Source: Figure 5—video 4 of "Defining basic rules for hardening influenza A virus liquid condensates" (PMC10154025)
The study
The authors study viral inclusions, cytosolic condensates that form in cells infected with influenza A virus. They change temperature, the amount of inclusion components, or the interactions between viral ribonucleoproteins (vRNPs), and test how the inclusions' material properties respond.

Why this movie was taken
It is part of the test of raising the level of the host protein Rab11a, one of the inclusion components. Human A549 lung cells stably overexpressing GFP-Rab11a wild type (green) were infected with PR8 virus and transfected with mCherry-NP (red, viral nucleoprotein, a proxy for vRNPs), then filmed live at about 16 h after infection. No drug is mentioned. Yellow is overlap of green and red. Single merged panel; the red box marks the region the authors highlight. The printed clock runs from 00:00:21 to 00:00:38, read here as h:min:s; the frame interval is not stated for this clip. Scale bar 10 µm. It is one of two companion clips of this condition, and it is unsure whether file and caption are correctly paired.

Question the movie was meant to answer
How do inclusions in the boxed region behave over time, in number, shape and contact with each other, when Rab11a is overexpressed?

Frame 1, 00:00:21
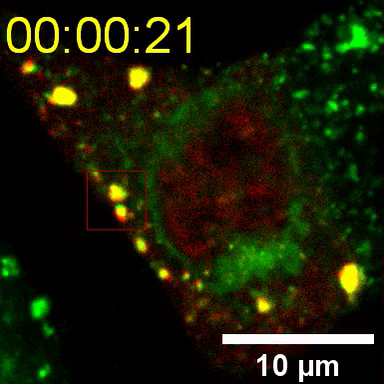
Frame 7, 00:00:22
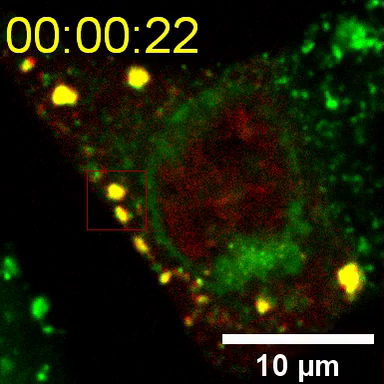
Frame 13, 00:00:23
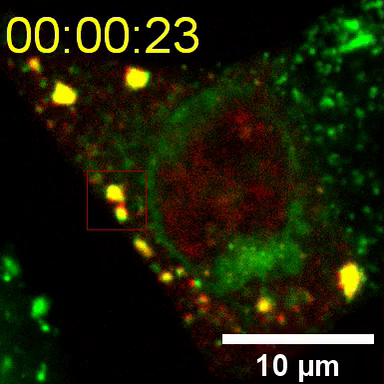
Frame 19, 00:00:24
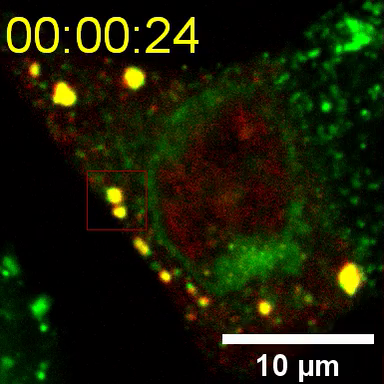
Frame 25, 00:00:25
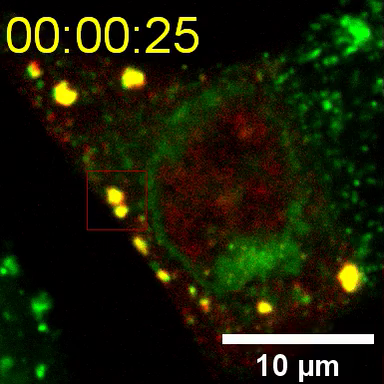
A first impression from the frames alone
Inclusion joining looks two-step: long reversible contact with one failed bridge, then seconds-long rounding. The two inclusions approach and deform against each other from 00:00:21 to 00:00:31. Both markers bridge them at 00:00:26, then the waist sharpens again at 00:00:27. The junction becomes seamless at 00:00:32, and the body is nearly round at 00:00:38. In simple liquid drops this small, a true neck is expected to widen irreversibly, so a bridge that opens again suggests something between the surfaces. That could be membrane, a cytosolic film or a tether made of Rab11a vesicles. The rate-limiting step may then be surface contact rather than bulk viscosity, so rounding time alone would misstate the material property. The failed bridge may instead be blur from two bodies below the resolution limit, and the lower inclusion may have left focus.

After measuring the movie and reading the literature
Flu inclusions touch, appear to part, then merge
In one pair of droplet-like influenza inclusions, the gap looks filled for a moment, reopens a second later, and then closes for good as the two merge and round up within about six seconds, but the film cannot tell whether the first filling was a real connection or two bodies too close to resolve.

What could not be tested comes first: this is a flat, clipped film with no membrane marker and no bleached partner, so neither a true connection nor a surface barrier can be shown.

What is seen is one pair in one cell. Two influenza inclusions are apart at 21-22 s, come close over 23-31 s, form one long body at 32 s and are nearly round by 37-38 s. At 26 s the valley between them fills in both colours (0.85 NP, 0.81 Rab11a of the lower peak), falls to 0.66 and 0.48 at 27 s, and reaches 0.99 and 0.98 at 32 s. Added pixel noise moves these by only 0.01-0.03, so the reopening is real in the pixels. It rests on one image, because the film has one image per second. NP alone also fills the gap at 25 and 29 s, and the upper body is stretched thin at 26 s.

A filled valley does not prove a connection. Simulated unconnected bodies reach 0.76-0.83 when touching, and 0.75-0.94 at 100 nm apart with clipping in the estimated range. One hardened pair that never rounds also fills and reopens, although it may truly stick.

In other films, 0 of 2 scorable joinings reopen; a third is ambiguous, with a small bleb set off again after bridging. None of these had raised Rab11a, so the effect of Rab11a is untested. The one companion clip in this condition shows a split. Necks may therefore open in these cells, and fusion and fission depend largely on microtubules. A broken bridge would not by itself imply a film or membrane.

The paper prints this pair as fusion in Figure 5A, including 26 s, but skips 27-31 s; two captions appear swapped. It times fusion from first touch, mean 5.8 s, close to the 5-6 s rounding here. The reader's caution is fair in principle: docking delay would be folded in. The nearest known result is transient meeting of influenza RNP foci, commoner than fusion; what remains new is only the possible order fill, reopen, fuse in one large pair.

My reading, about 60%: jostling below the resolution limit, then ordinary liquid fusion. A real bridge that broke is about 25%, a surface barrier about 10%, depth alone about 5%. Fast, unsaturated volume imaging of many pairs at normal and raised Rab11a, with one partner bleached, would decide.

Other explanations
1. A real narrow bridge formed at 25-26 s and broke: 25%. For: both colours at 26 s, far above pixel noise; stretched upper body; possible partial reopening in Fig 5 video 2. Against: one image, clipped; 0 of 2 clean joinings reopen. It would not need a surface barrier: a body splits in the same condition (Fig 5 video 3), and nocodazole greatly reduces fusion and fission, so active pulling could break a neck. Irreversible widening is a rule for passive drops (inference).
2. A surface barrier (membrane, film or vesicle tether) delays joining: 10%. Untested: no membrane marker, no resolved contact. For: about 8 s of close proximity before joining; inclusions contain vesicles and meet ER. Against: in Fig 6 video 1 a pair joined within about 1-2 s of touching, though without raised Rab11a.
3. Different depth, or the lower body leaving focus, as the whole story: 5%. For: signal ends at about 85%. Against: a continuous long body shortens in both colours over 32-38 s.
4. Pixel noise, drift or repeated frames as the cause: rejected.

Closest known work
Nearest, PMC3946384 (opened): in 3D light-sheet films at 2 s steps, most encounters of influenza GFP-PA foci were transient colocalisation then separation (69% MDCK, 88% A549), and few were fusions (9%, 16%). Same: viral RNP bodies meet, often without fusing. Differs: diffraction-limited foci and no neck or rounding. Left as new: only the possible sequence fill, reopen, then fuse in 1 large Rab11a-rich pair.
PMC6456594 (opened): inclusions fuse, divide and regain round shape; nocodazole greatly reduces both. Differs: no failed bridge.
PMC10695400 (opened): GFP-Rab11a inclusions show on/off contacts with ER, and fusion/fission there. Differs: contacts with ER, not between inclusions.
PMC8514506 (opened): condensate fusion time depends on shear relaxation. Differs: in vitro, after contact.
PMC7360371 (opened): used-up valencies can stop coalescence without a membrane. Differs: simulation.
PMC11788481 (abstract only) and PMC8316449 (abstract only): simulated arrested coalescence and surfactant-like clients.

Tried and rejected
The first dip measure sometimes picked two peaks within one body; replaced by fitted centres and shared centres with a noise test. The automatic-peak measure on Fig 6 videos 1 and 2 had the same fault: it gave 0.99 at frame 5 of Fig 6 video 1, when the bodies were plainly apart; tracked centres give 0.02. Saddle scan on Fig 5 video 3 and region tracking on Fig 5 video 1 failed through stray fragments or a wrong crop; video 1 was redone, video 3 judged by eye. The split measure on Fig 5 video 2 mixes several fragments, so that film is judged by eye. Gaussian fits to clipped data leave 14-24 grey levels residual in most images, so peak heights are rough. My earlier idea that channel disagreement makes the 26-27 s drop noise is withdrawn: it exceeds pixel noise; the disagreement shows only that the gap measure varies with more than a connection.

